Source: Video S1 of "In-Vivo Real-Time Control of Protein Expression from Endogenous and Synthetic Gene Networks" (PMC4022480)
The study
The authors build a computer-run platform (microfluidic chip, time-lapse microscope, motorised syringes) that measures a fluorescent protein in growing budding yeast and switches the sugar supplied, and test it on a native promoter and a synthetic network.

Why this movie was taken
It is the signal-tracking experiment on the five-gene synthetic network IRMA. Cells grow as a monolayer in a trap; the reporter is the fusion protein Cbf1-GFP. Galactose is the "on" input, glucose the "off" input. Before time 0 is a calibration phase (galactose, then glucose); from time 0 the controller chooses the sugar, and the reference is a triangular wave. Top left: GFP fluorescence of the cells. Top right: cell count. Bottom left: reference (blue), measured Cbf1-GFP (green), control input (black). Bottom right: histogram of cell fluorescence. Images were sampled every 5 min; the printed clock runs from -595 to 2000 min. No scale bar is visible in the two frames checked.

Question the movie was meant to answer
How does the population's average Cbf1-GFP fluorescence compare with the reference over time, and what happens to cell number and the spread of fluorescence?

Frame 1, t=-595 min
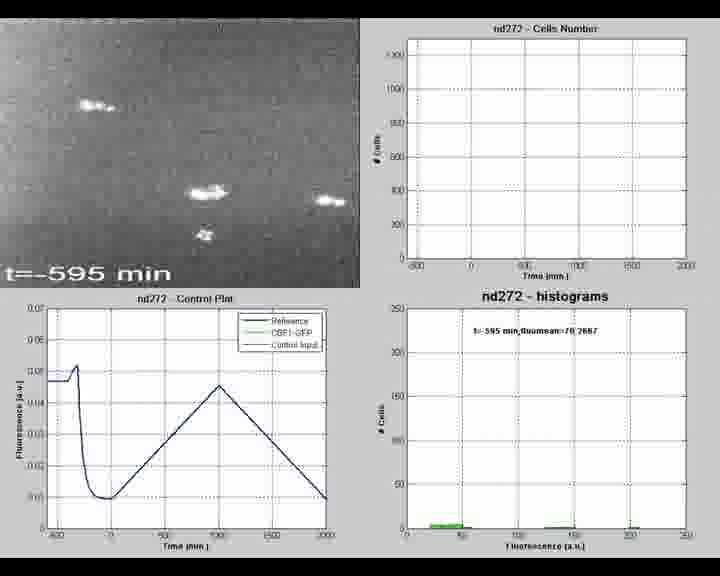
The cells are budding yeast carrying IRMA, a five-gene network in which transcription factors regulate one another's promoters. From published work on IRMA, Swi5 drives Cbf1-GFP from the HO promoter, Cbf1 drives Gal4, and Gal4 drives Swi5, closing a positive loop. Swi5 also induces Ash1, which represses HO, and Gal80, which inhibits Gal4. Galactose relieves Gal80's block and turns the loop on; glucose shuts off the GAL promoter driving Swi5, after which existing Cbf1-GFP should fall through dilution by growth and degradation. The HO promoter is known to respond slowly, so output lags behind the sugar.

The experiment asks whether switching sugars can steer the population's mean Cbf1-GFP up a ramp from about 0.01 to 0.045 and down again, over roughly 2000 min of division.

Now the network is in the galactose part of calibration, and the few founder cells carry Cbf1-GFP, forming four small fluorescent groups in an otherwise empty trap. Expression is already uneven: the histogram shows a low group near 20–60, a few cells around 120–150 and one or so near 200, with a mean of 70.3. With so few cells, one bright cell shifts that mean, and unequal inheritance or noisy promoter firing could explain the spread. No measured time course exists yet, so whether expression is steady is unknown.

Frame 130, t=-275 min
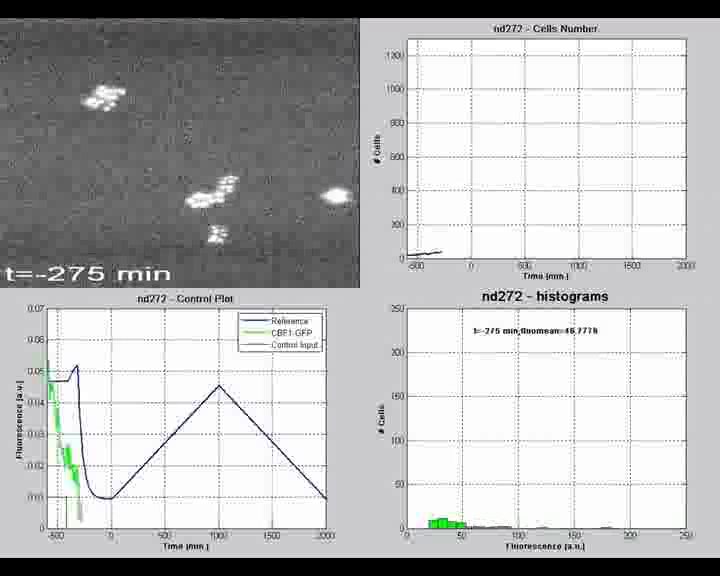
The population is losing Cbf1-GFP while it divides, but its two readouts disagree about when. Plotted output halves from about 0.05 to 0.025 by -460 min, rebounds briefly near -400 min and is about 0.016 by -320 min. The histogram mean stays near 64–84 until -480 min, then sits at 51–60. Both losses mostly precede the input step at about -420 min, which probably marks the switch to glucose, so glucose cannot have started them. Published IRMA models also give HO a 100-min delay (PMC2784219), so glucose should act only after about -320 min.

The founders bud into larger clusters, from about 15 cells to 28 by -430 min and about 40 at the end. If synthesis had stopped, growth alone would nearly halve a stable protein by -430 min, so dilution could explain much of the early loss. Why synthesis would fall in galactose is unknown; loading stress, Ash1 and Gal80 feedback, or photobleaching could contribute.

The last drop is different: at -300 min the mean falls from 54 to 43 within one 5-min sample and stays low. Neither dilution nor ordinary protein turnover is that fast, so focus or background correction probably changed.

Most cells now lie near 20–50, but a sparse tail persists to about 180.

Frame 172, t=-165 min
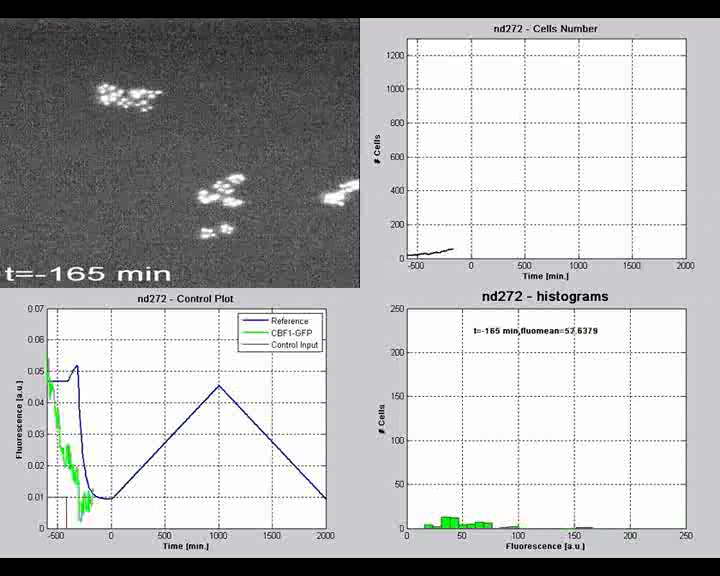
The network has stopped losing Cbf1-GFP and is sitting near its off level in glucose. After a minimum of about 0.002 near -285 min, the measured output recovers and fluctuates around 0.005–0.012, ending near the flattening reference. The clusters keep budding and the count rises from about 40 to nearly 60, faster than before, perhaps because glucose supports quicker growth.

That growth alone should dilute a stable protein by about a third, yet the histogram mean only fluctuates around 43–50 until -175 min and ends at 52–53. Residual synthesis, probably leaky HO promoter firing, could balance dilution; autofluorescence and background could also set this floor. The final rise is no larger than the scatter between samples, and the input is still at its off level, so it is not evidence of reactivation.

More cells now occupy the 55–75 range, and a few brighter ones, up to about 165, show that shut-off remains uneven.

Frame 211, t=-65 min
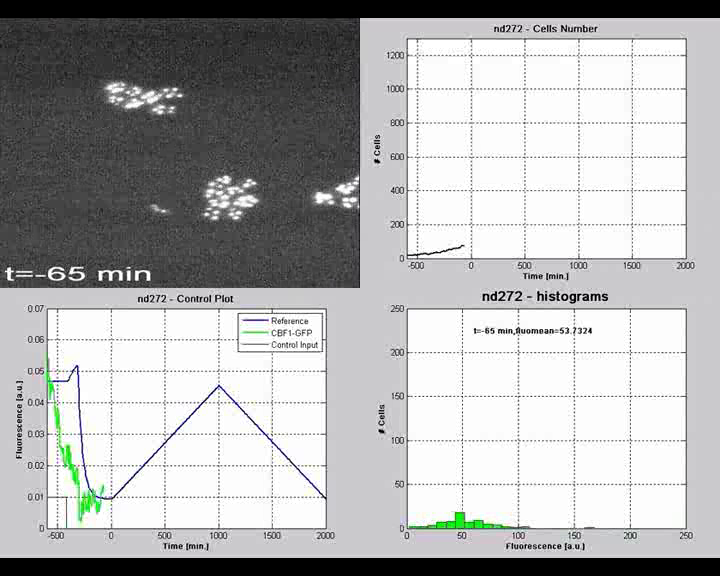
The network stays off in glucose: cells keep dividing, but Cbf1-GFP per cell does not fall further. The count rises from nearly 60 to about 75, an apparent doubling time of 4–5 h. That should dilute a stable protein by about a fifth, yet the histogram mean mostly fluctuates around 49–54, with single samples a few units outside. This again fits leaky HO firing replacing what growth dilutes, or a floor set by autofluorescence. The plotted output dips near -120 min, then rises to about 0.013, slightly above the reference; with the input unchanged, this is within its earlier noise and is not evidence of reactivation.

The small cluster splits, and its cells come to lie against the larger neighbouring colony in two moves, each within about 10 min. That is too fast for growth, so flow probably carried them. A dim cell group also appears beside that colony between one sample and the next, likely carried in, so not every added cell need be a local birth.

The histogram now has one main peak near 45–50. Very dim cells, perhaps new buds or the arrivals, and one near 165 keep it broad.

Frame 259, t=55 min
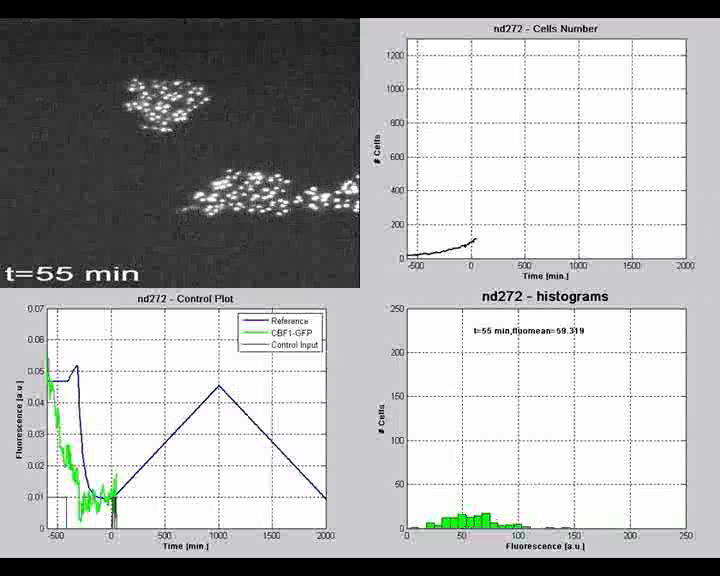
The network shows no clear response yet as control begins and the input starts switching rapidly between on and off from time 0. From one sample to the next the histogram mean swings between about 43 and 59: it is 43 at 15 min, 59 at 30 min, 46 at 40 min and 59 at 55 min. Such swings within 5–15 min are too fast for synthesis or loss of the protein, so focus or segmentation probably causes most of them. Their average, about 53, is close to the level before control. Plotted Cbf1-GFP fluctuates up to about 0.017, above the reference near 0.012, and is equally uncertain.

A galactose response is not expected yet: Gal4, Swi5 and then GFP must be made and mature, and published IRMA models give the HO step a 100-min delay (PMC2784219). The signal lies in compact spots, probably nuclei, as expected for the DNA-binding protein Cbf1.

In this sample the histogram forms a broad plateau around 35–75 instead of one peak near 45–50, but this may be part of the same scatter.

Division continues, from about 75 to nearly 120 cells, a doubling time near 3 h. The larger colony spreads to meet its neighbour and the still-dim group.

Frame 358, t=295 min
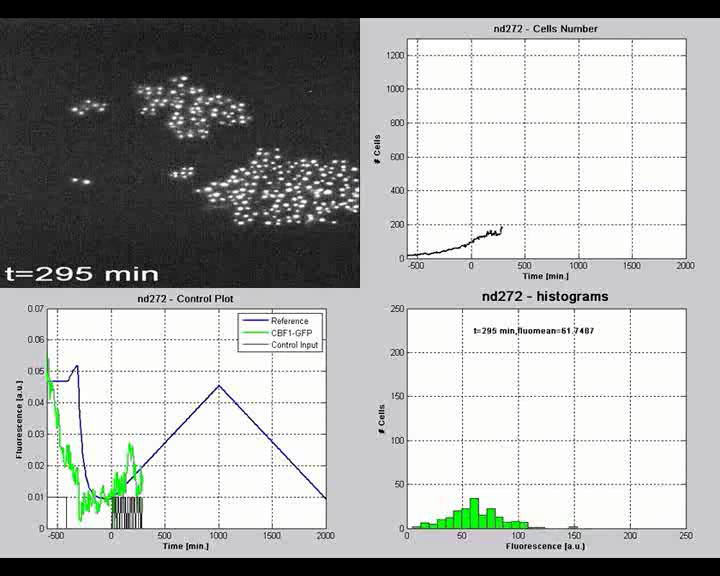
The network makes a brief upward excursion in Cbf1-GFP rather than a steady climb, while sugar pulses continue. The histogram mean scatters around 53–60 until 135 min, rises over 40 min to nearly 70 at 175 min, stays near 66 until 205 min, falls to about 52 by 240 min and ends near 62. Plotted output agrees: it peaks near 0.027, falls to about 0.011 and recovers to just below the reference.

The rise starts roughly 135 min after the first galactose pulses, which fits the 100-min HO delay of published IRMA models (PMC2784219) plus time to mature GFP. Growth with a 3-h doubling would remove about a fifth in the 65 min of the fall. The histogram loses about a quarter but plotted output more than half, and part of the drop comes in one 10-min step, so active degradation or a focus or segmentation error probably adds to dilution.

The count stalls near 140–150, then jumps from about 145 to nearly 190 in 15 min, too abruptly for division alone. Small groups appear away from the colonies, probably carried in, and cells may leave at the field edge. Expression remains broad, about 10–110 with a peak near 60, without a separate fully on population.

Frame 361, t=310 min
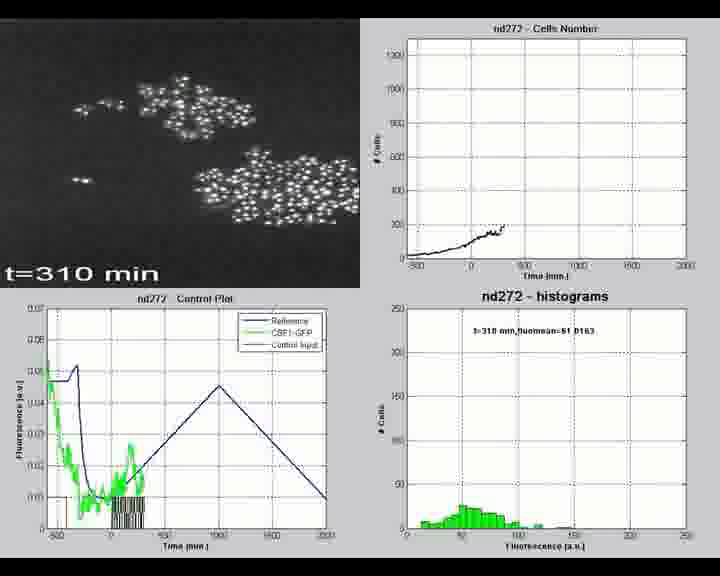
The network's average Cbf1-GFP is essentially unchanged over these 15 min, with the histogram mean slipping only from 61.7 to 61.0 as sugar pulses continue. At a doubling time near 3 h, growth alone would dilute a stable protein by about 5–6%, so synthesis may be partly replacing it, although background signal and measurement noise could hide such a small loss. The main peak shifts from about 60 to 50–55, but with fewer than 200 cells this is not a clear change in expression.

The clearer event is mechanical: the small cell group beside the larger colony crosses the gap and joins its margin within 5 min. That is too fast for growth, so medium flow probably moved it. The loose group near the other colony also separates and partly drifts toward it, while the isolated pair stays put. Such mobility supports the earlier suggestion that arriving cells contribute to abrupt jumps in count.

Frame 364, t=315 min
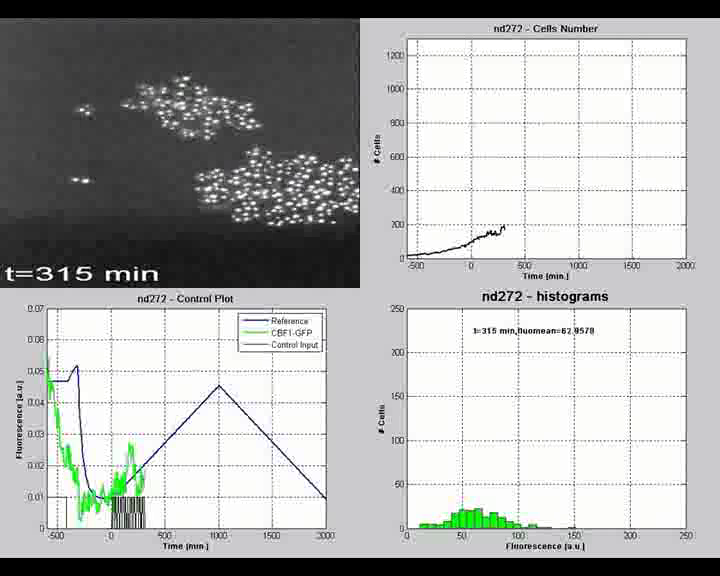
The cells are still being rearranged mechanically, while the network's average output barely changes. Part of the loose group beside the smaller colony completes the drift noted earlier and now touches that colony's margin. The rest of the group and the isolated pair stay behind. Five minutes is too short for budding to close the gap, so medium flow probably carried these cells. The colony's opposite end also spreads slightly, suggesting that its cells are only loosely held.

The histogram mean rises from 61.0 to 63.0, about 3%, too small and brief to credit to a galactose pulse, given the slow HO promoter and the time GFP needs to mature. The main peak returns to about 60, supporting the view that its previous shift was sampling noise. Cbf1-GFP remains broadly spread, from about 10 to 115 with rare cells near 150. The count stays just below 200, with no clear burst of division.

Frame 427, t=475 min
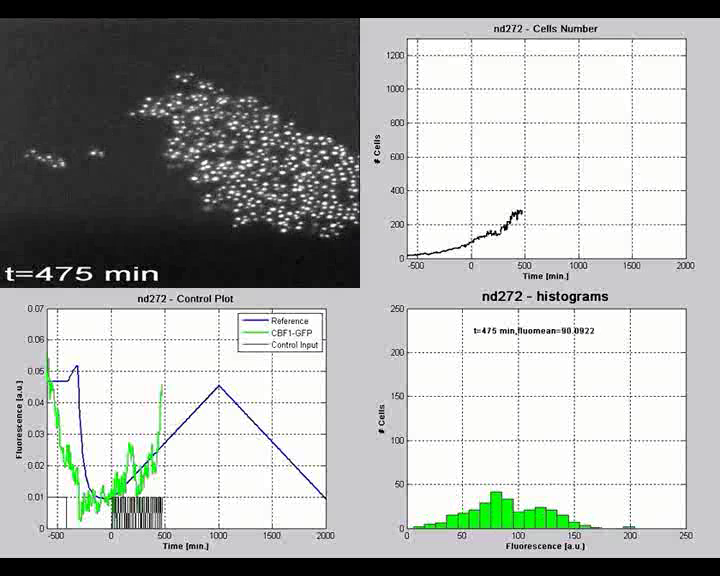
The network finally makes a strong upward move. The histogram mean hovers at 60–69 until about 415 min, then climbs through the upper 70s to 90 by 475 min, while plotted Cbf1-GFP shoots from about 0.02 to 0.045, well above the reference near 0.027. Because division dilutes the protein, a real rise of this size needs much faster synthesis. Output had mostly lagged the ramp since about 230 min, so the controller probably favoured galactose. Gal4, Swi5 and the slow HO promoter would then deliver that response late, with the positive loop amplifying it into an overshoot. The plotted surge, mostly within about 30 min, is sharper than the histogram's, so focus or background could exaggerate it; background over part of the trap has been higher since 315 min.

The whole distribution shifts: the main peak moves to about 80, with a shoulder near 120, perhaps cells that activated earlier or more strongly.

The count reaches about 280, but it jumps from about 215 to 250 around 355–370 min, so arrivals or segmentation probably add to division. The gap between the two colonies closes between 390 and 400 min, too fast for growth alone, so flow probably helped; they then merge into one sheet.

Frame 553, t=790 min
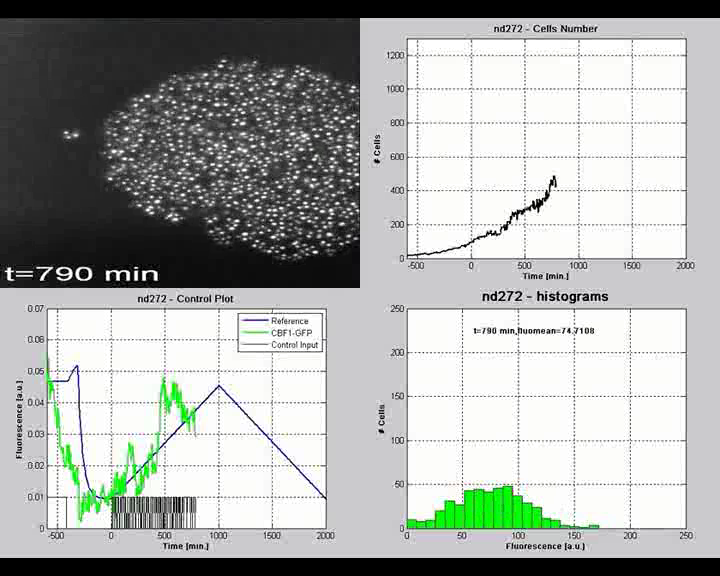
The network holds its overshoot for about three hours, then declines until the rising reference overtakes it. Plotted Cbf1-GFP peaks near 0.048, dips to about 0.039 and rebounds to about 0.046 by 600 min. It then falls to meet the reference near 700 min, runs along it until about 750 min and drops below, to roughly 0.03 by 790 min. The histogram mean stays at 82–92 until about 645 min, eases through the low 80s and ends at 75. While output was high, the controller probably favoured glucose, but existing Swi5 and the slow HO promoter would sustain synthesis, leaving growth to dilute Cbf1-GFP gradually.

The shoulder near 120 has merged into one broad distribution by 525 min, so it was probably not the stable early-activated subgroup I suggested. More very dim cells now appear, perhaps new buds or segmentation errors, and lower the mean.

The merged colony expands into a rounded sheet. Its count rises from about 280 to 430–480, an apparent doubling time near 7 h. From about 605 min neighbouring cells move apart fast enough to double the sheet's area in 4–5 h, so cells leaving the field or missed in the crowd probably hide some division.

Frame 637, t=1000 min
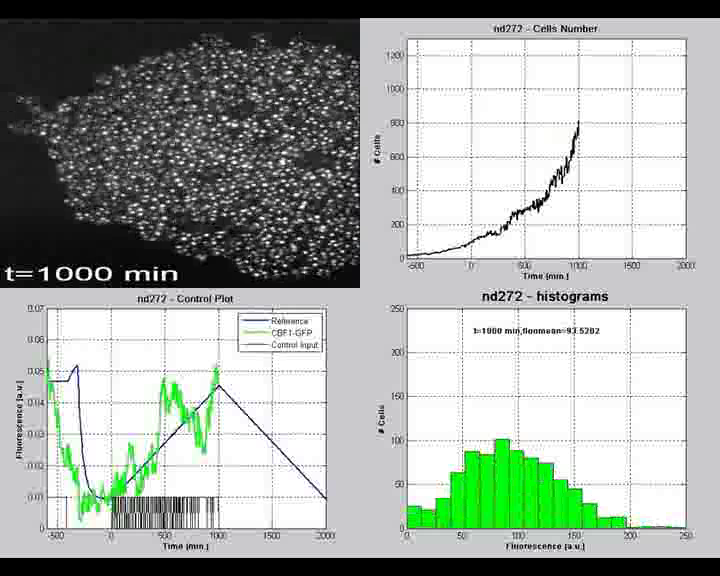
The network switches back into net Cbf1-GFP accumulation and overshoots again as the reference peaks. Plotted output keeps falling to about 0.024 near 860 min, then climbs to about 0.052 by 970–1020 min, above the 0.045 peak. Around 820–885 min the rapid input switching gives way to about an hour held at the on level, so sustained galactose probably relieved Gal80 and drove Gal4, Swi5 and then HO. The upturn near 860 min comes too soon to be caused mainly by that hour if HO delays output by 100 min, as published IRMA models assume (PMC2784219). It fits better the drop below the reference near 750 min, when the controller probably began favouring galactose; the held hour and the positive loop would then carry the rise into overshoot.

Growth dilutes the protein meanwhile, so synthesis must exceed it. The histogram mean rises more modestly, from about 70 near 855 min to 98 at 975 min and 93.5 now, so focus or background may exaggerate the plotted surge.

The bright tail extends from about 150 to nearly 200 while very dim cells persist: cells respond unequally, without a separate on population.

The count reaches about 800, an apparent doubling time of 4–5 h, as the sheet expands outward and its tip reaches the outlying cells.

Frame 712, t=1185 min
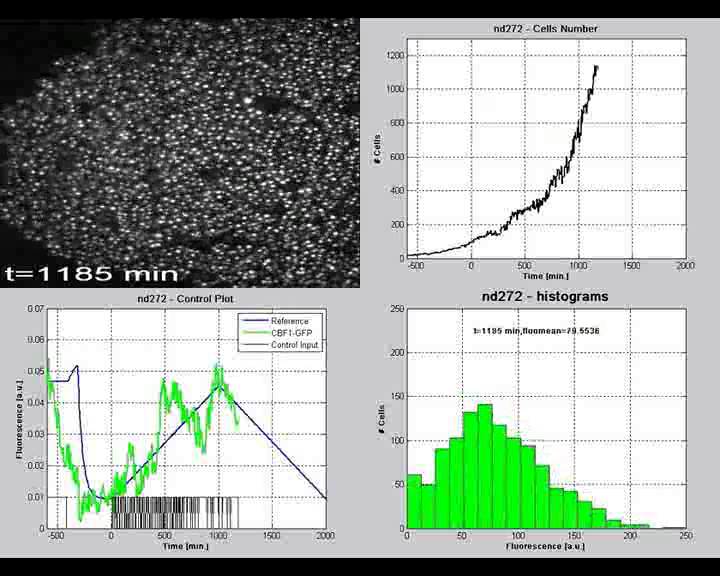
The network moves from overshoot into net Cbf1-GFP loss and, for now, follows the falling reference fairly well. The histogram mean rises to about 99 at 1020 min, then drifts down to 79.6, while plotted output falls from about 0.052 to 0.033, ending below the reference near 0.038. Sugar switches are now sparse, and the longest pause, around 1110–1165 min, sits at the on level. Output is therefore falling while galactose is still often supplied. Earlier glucose pulses acting through the slow HO promoter, or Ash1 and Gal80 feedback, could explain this; the plot cannot separate them.

The count rises from about 800 to 1,130, enough to dilute a stable protein by roughly 30%. Neighbouring cells move apart at a rate that doubles the sheet's area in about 4 h, which would dilute it by about 40%. Growth could therefore explain most of the plotted decline; the histogram's smaller fall suggests that some synthesis continues.

The main peak slides from about 85 to 70, the dimmest bin more than doubles, and the bright tail persists beyond 200: loss is population-wide but uneven. Cells towards the sheet's advancing side become about a quarter dimmer than those in its body, from a lower dose, faster dilution or poorer focus there.

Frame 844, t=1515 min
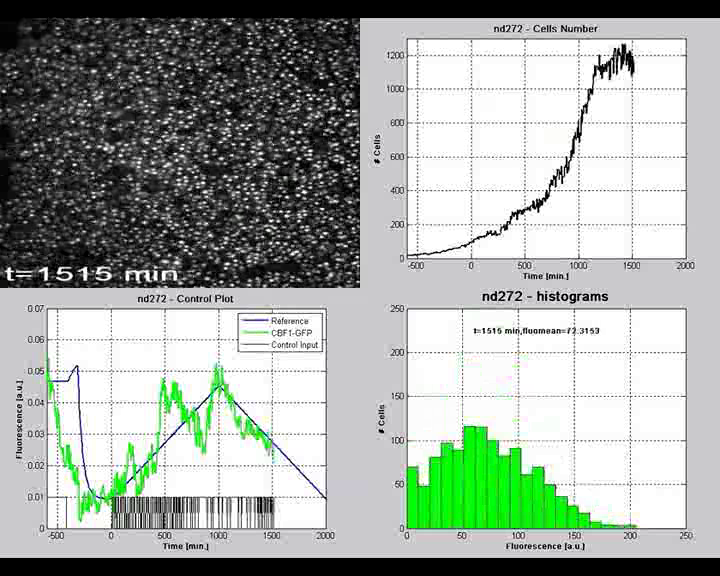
The network loses Cbf1-GFP slowly, with synthesis nearly keeping pace with growth. Plotted output dips below the falling reference, hovers near 0.03, nearly meets the reference around 1400–1450 min and ends slightly below it, near 0.023. The histogram mean mostly stays at 76–83 until about 1400 min, then slips to 72.3. Output below target probably made the controller favour galactose, with Gal4 and Swi5 sustaining HO firing; rapid switching resumes from about 1350 min as the error shrinks.

The count stops rising and fluctuates between about 1,050 and 1,260, but division has not stopped. As the sheet fills the remaining open space, cells on either side of a line within it move steadily in opposite directions, mainly along one axis. An unusually bright cell and its neighbouring gap travel to the far field edge and leave. Uniform flow would carry all cells the same way, so growth is exporting cells. The spreading rate corresponds to a doubling time near 3.3 h, enough to dilute a stable protein about threefold over this interval. Output falls by only about a third, so synthesis must replace most of what growth dilutes, and the count no longer measures growth.

Expression remains broad and single-humped, with a persistent very dim group and a bright tail now ending near 205.

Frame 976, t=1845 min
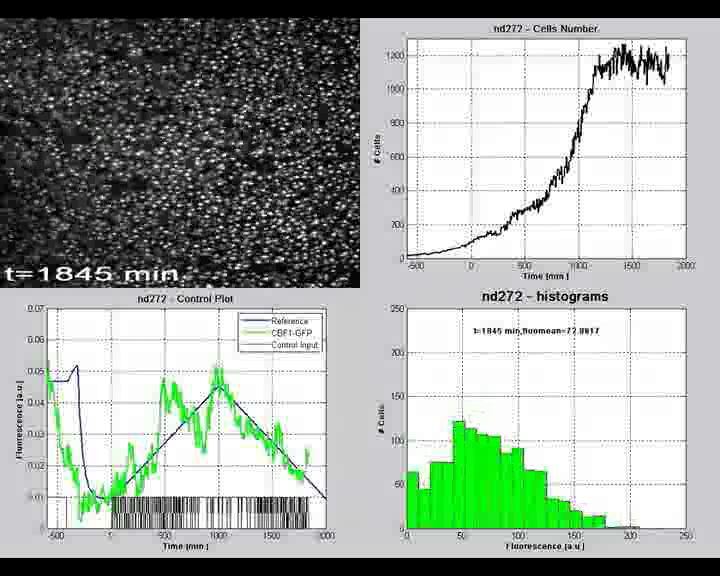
The network keeps making Cbf1-GFP while its average broadly follows the falling reference, with two upward departures. Plotted output rises from about 0.022 to 0.033 near 1560 min, falls to about 0.017 by 1780 min, then jumps to about 0.026 near 1810 min before ending near 0.02, above the reference. The histogram mean confirms the first rise, climbing from 72 to about 82 by 1555–1575 min and returning to 71 by 1605 min. It probably reflects delayed HO firing after the below-target spell favoured galactose, although so quick a return suggests that measurement scatter adds to it. The second departure is abrupt, while the histogram mean rises only from 66.5 to 72.9, so focus or segmentation may exaggerate it.

The count stays near 1,050–1,250, yet the sheet is still growing. Cells on either side of a line within it move apart, now almost entirely along one axis, so that distances along it stretch about 1.7-fold between 1685 and 1845 min. Uniform flow would carry both sides the same way, so division drives cell export, at a doubling time of about 3.2 h. Continuing dilution means synthesis must sustain the signal above its autofluorescence floor.

Expression remains broad and single-humped, peaking near 45–50, without a separate off population.

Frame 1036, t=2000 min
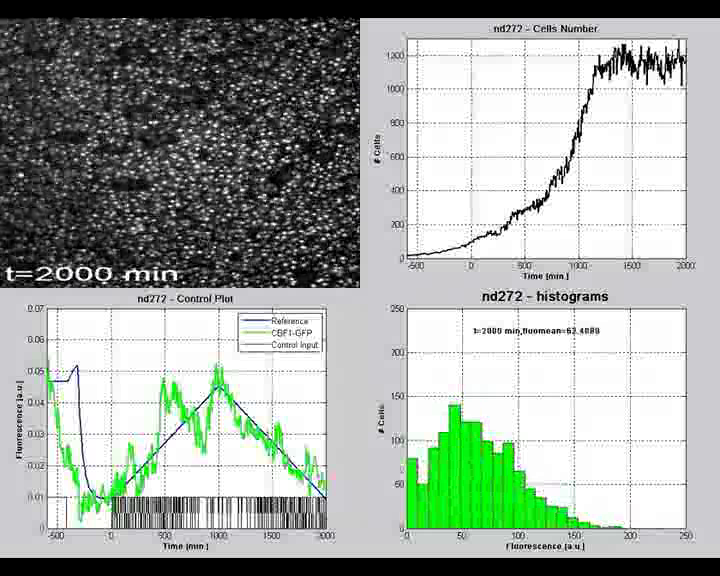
The network lets Cbf1-GFP fall as the reference reaches its lowest point, but not smoothly. The histogram mean dips to about 61 at 1855 min, returns to about 72 by 1890–1910 min and then slips to 62. Plotted output also peaks near 0.024 around 1890 min and falls to about 0.013, against a final reference near 0.01, so it stays somewhat high throughout. Output above target probably favoured glucose, lowering Swi5 and HO firing, though sugar switching continues.

The sheet still spreads in both directions from a line within it, at a doubling time near 3 h, so growth alone could dilute a stable protein by about 45%. The plotted fall is of that order; the histogram's smaller fall may reflect autofluorescence or background. Its mean stays above the roughly 50 seen in glucose before time 0, so residual protein or a higher background in the crowded sheet remains.

The count fluctuates between about 1,050 and 1,280, consistent with continued cell export. The bright tail thins and the peak stays near 45, with the very dim group persisting. Overall, the controller steered the population average up and down with lag and two large overshoots, following the descent better than the ascent, but never made individual cells uniform.

